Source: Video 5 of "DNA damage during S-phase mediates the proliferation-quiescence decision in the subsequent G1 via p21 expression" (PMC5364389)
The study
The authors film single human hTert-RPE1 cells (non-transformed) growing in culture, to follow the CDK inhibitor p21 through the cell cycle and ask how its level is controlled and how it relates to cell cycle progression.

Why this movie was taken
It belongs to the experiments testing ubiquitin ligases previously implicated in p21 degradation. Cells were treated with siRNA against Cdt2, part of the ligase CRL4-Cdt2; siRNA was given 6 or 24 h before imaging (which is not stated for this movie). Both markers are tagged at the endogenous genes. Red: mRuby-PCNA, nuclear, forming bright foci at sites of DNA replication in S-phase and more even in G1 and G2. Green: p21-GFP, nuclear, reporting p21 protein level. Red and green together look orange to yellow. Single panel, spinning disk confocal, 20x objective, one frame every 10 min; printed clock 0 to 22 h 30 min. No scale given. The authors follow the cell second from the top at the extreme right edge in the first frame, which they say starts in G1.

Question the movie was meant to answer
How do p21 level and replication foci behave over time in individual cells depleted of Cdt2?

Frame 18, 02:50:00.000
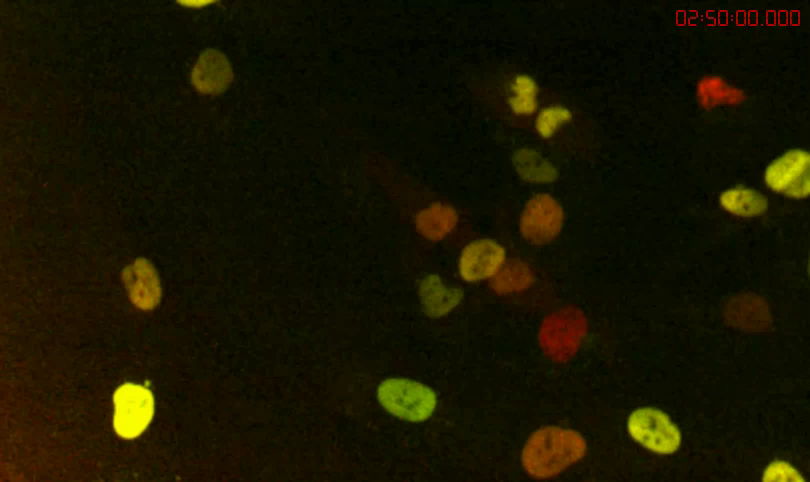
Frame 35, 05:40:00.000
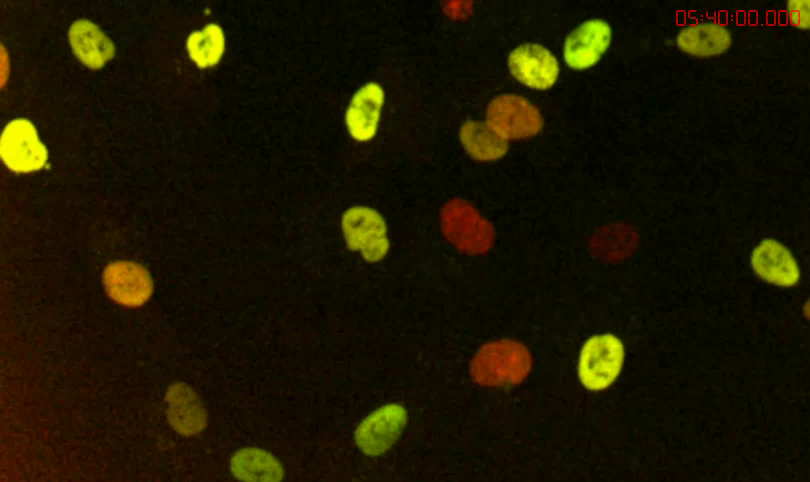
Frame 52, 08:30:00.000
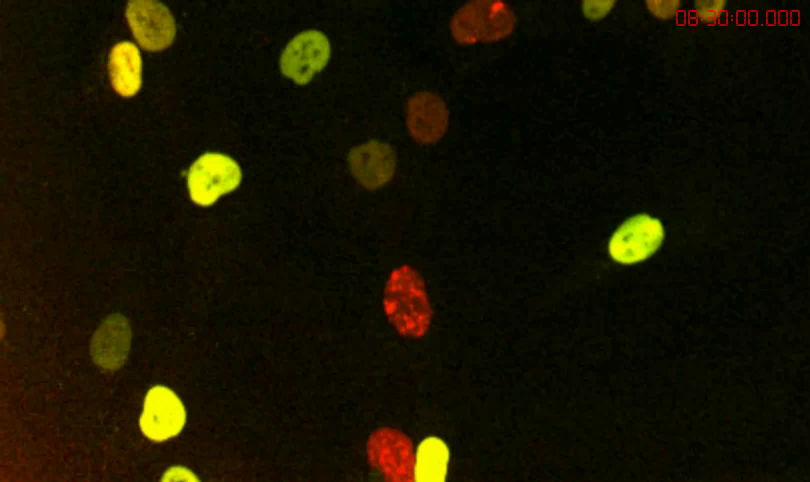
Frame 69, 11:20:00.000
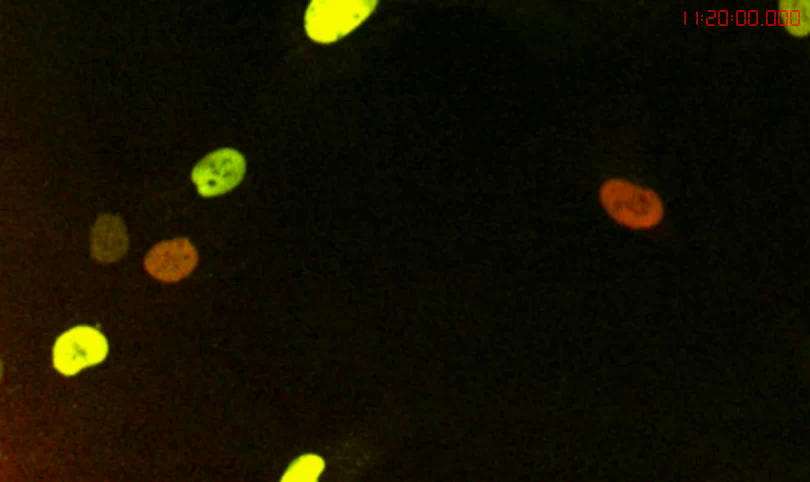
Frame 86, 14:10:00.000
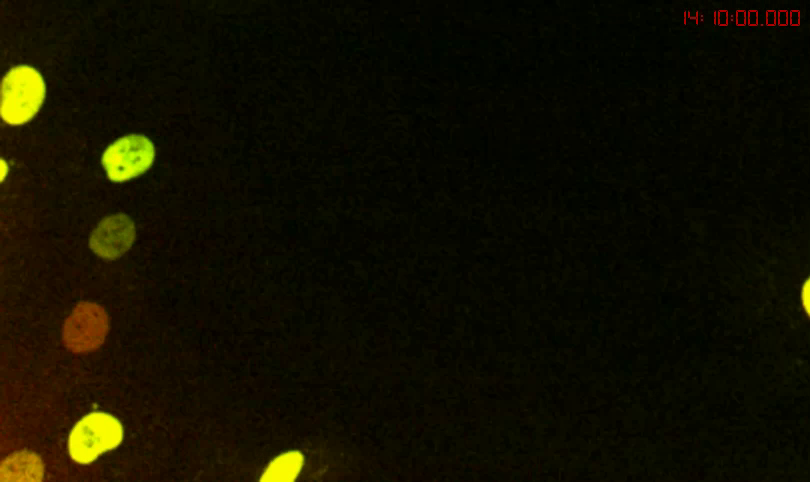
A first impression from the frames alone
Repeated p21 pulses about 3.5 h apart in one undivided cell. Seen: after apparent S entry, the p21/PCNA ratio peaks near 08:10 and 11:40 and dips near 09:50 and 13:10 without coarse foci. At the first dips PCNA looks mottled, and it smooths as p21 returns. The dim neighbour does not pulse, so general bleaching or illumination change is unlikely. Inference: either p53-driven synthesis pulses feed a short-lived p21, or p21 turnover restarts each time replication resumes, making a relaxation oscillator between p21 and CDK2/replication. The paper's question expects p21 to stay low in S, so repeated pulses are notable.

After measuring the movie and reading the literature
Repeated p21 pulses in one undivided Cdt2-depleted cell
In one cell treated to remove Cdt2, the cell cycle brake p21 rose and fell three times at intervals of 3.5 and about 4.3 hours without the cell dividing; this is real, but the paper already reports it and shows the same cell.

p21 normally disappears when DNA replication begins, because CRL4-Cdt2 destroys it where PCNA is loaded. Does a cell treated against Cdt2 really show p21 returning in pulses?

What could not be tested comes first. There is no second Cdt2-depleted movie, and no p53, CDK2 or Skp2 readout, so neither the generality nor the driver can be decided here. The test for returning replication foci gave a mixed result.

What is seen: in the one followed cell, raw nuclear p21-GFP drops to zero, then peaks three times, at 08:10, 11:40 and 16:00 (24, 60, 94 units), with troughs of 8 and 16 between. Intervals are 3.5 and 4.3 h. The nucleus does not divide between pulses. Neighbours do not share its timing: over frames 71-80 it falls from 58 to 17 while two rise and one is steady. The dim neighbour is not perfectly flat, with one slow fall and rise, so the first reader's 'does not pulse' is too strong. PCNA red moves with p21, but with slopes between about 0 and 0.7, so constant bleed-through does not account for it.

How common: of 33 linked nuclei in this movie, one other shows a peak then a trough and one more shows a single trough. With one automatic detector, two or more swings occur in 2 of 22 main-movie tracks, against 1 of 663 control tracks, and no control track repeats a peak. The comparison is limited: only 198 control tracks span 50 frames, and the detector also finds no full repeat in the main movie because the focal track breaks.

The mechanism: PCNA is mottled at the first dips, but never in coarse foci. Texture is not higher than in the dim neighbour after that; one measure anticorrelates with p21/PCNA (-0.60), another does not (0.18). Replication restarting at each dip is therefore weakly visible. p53-paced synthesis and p21/replication feedback both remain possible.

The paper reports this. Text and legend describe cycles of p21 and PCNA foci in this very cell, and Supplementary Fig. 6d shows it at 8h20, 9h00, 12h10, 13h20 and 16h10 under the word 'oscillations'. Fig. 6 and Supplementary Fig. 7 model the feedback and a p53-triggered S-phase exit. I found no stated period or amplitude trend in what I read.

Verdict: real, and already the published point of the movie. A small measurement is added, and a caution about the foci. A decisive experiment would add p53 and CDK2 reporters to Cdt2-depleted cells, with and without p53 knockdown.

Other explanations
1) p53-paced synthesis, with p21 following because Cdt2 no longer clears it: about 0.4. For: the paper's simulated Cdt2-depleted cell uses one damage/p53 pulse (Supplementary Fig. 7e), and rising amplitude could reflect rising damage (inference). Against: nothing measured; p53 not imaged.
2) Focus, illumination or bleaching: 0.02. Against: from frame 71 to 80 the focal cell falls 58 to 17 while nuclei near it go 44 to 64, 164 to 201 and 210 to 202. For: the dim neighbour moves weakly in the same direction in two of three intervals.
3) Tracking swap: under 0.02 up to frame 107; about 0.15 after frame 119. Against: visual following, and the authors' stills match.
4) GFP bleed or ratio artefact: refuted for green; red covariation unexplained.
5) Ordinary p21 variation unrelated to Cdt2: about 0.2. For: single peaks or troughs are common in DMSO (19 of 293 tracks), and one DMSO track has two swings. Against: no control track repeats a peak.

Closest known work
PMC5364389 (source; opened): nearest and decisive. Same cell, same oscillation, same replication-interruption reading. Left over: interval (3.5, 4.3 h), rising amplitude, and the weak foci texture in this cell.
PMC10673849 (opened, passages only): p53 pulse period and p21 amplitude in single cells at different damage levels; same theme of pulsing, but no Cdt2 passage was returned.
Not opened, abstracts only: PMC8871960 and PMC8155957 (CRL4-Cdt2 substrates and re-replication), PMC3974872 (p21 must be removed by CRL4-Cdt2 because it blocks PCNA), PMC5087680 (re-replication after CRL4-Cdt2 loss). None mentions single-cell p21 pulses in the abstract.

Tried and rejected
A check segmentation merged the cell with its neighbour and followed a wrong nucleus before frame 40; replaced by watershed with hand-placed waypoints. Automatic linking breaks the focal track at frames 59-61, so automatic counts understate the main movie. My earlier statement that neighbours stay flat was too broad and is corrected. My earlier statement of no repeats in about 5,100 control cell-hours was by eye and is replaced by counts. Texture as proof of replication restart: rejected as inconclusive. Autocorrelation was not attempted: three peaks are too few. Searches for other live p21/PCNA papers returned none of direct relevance.

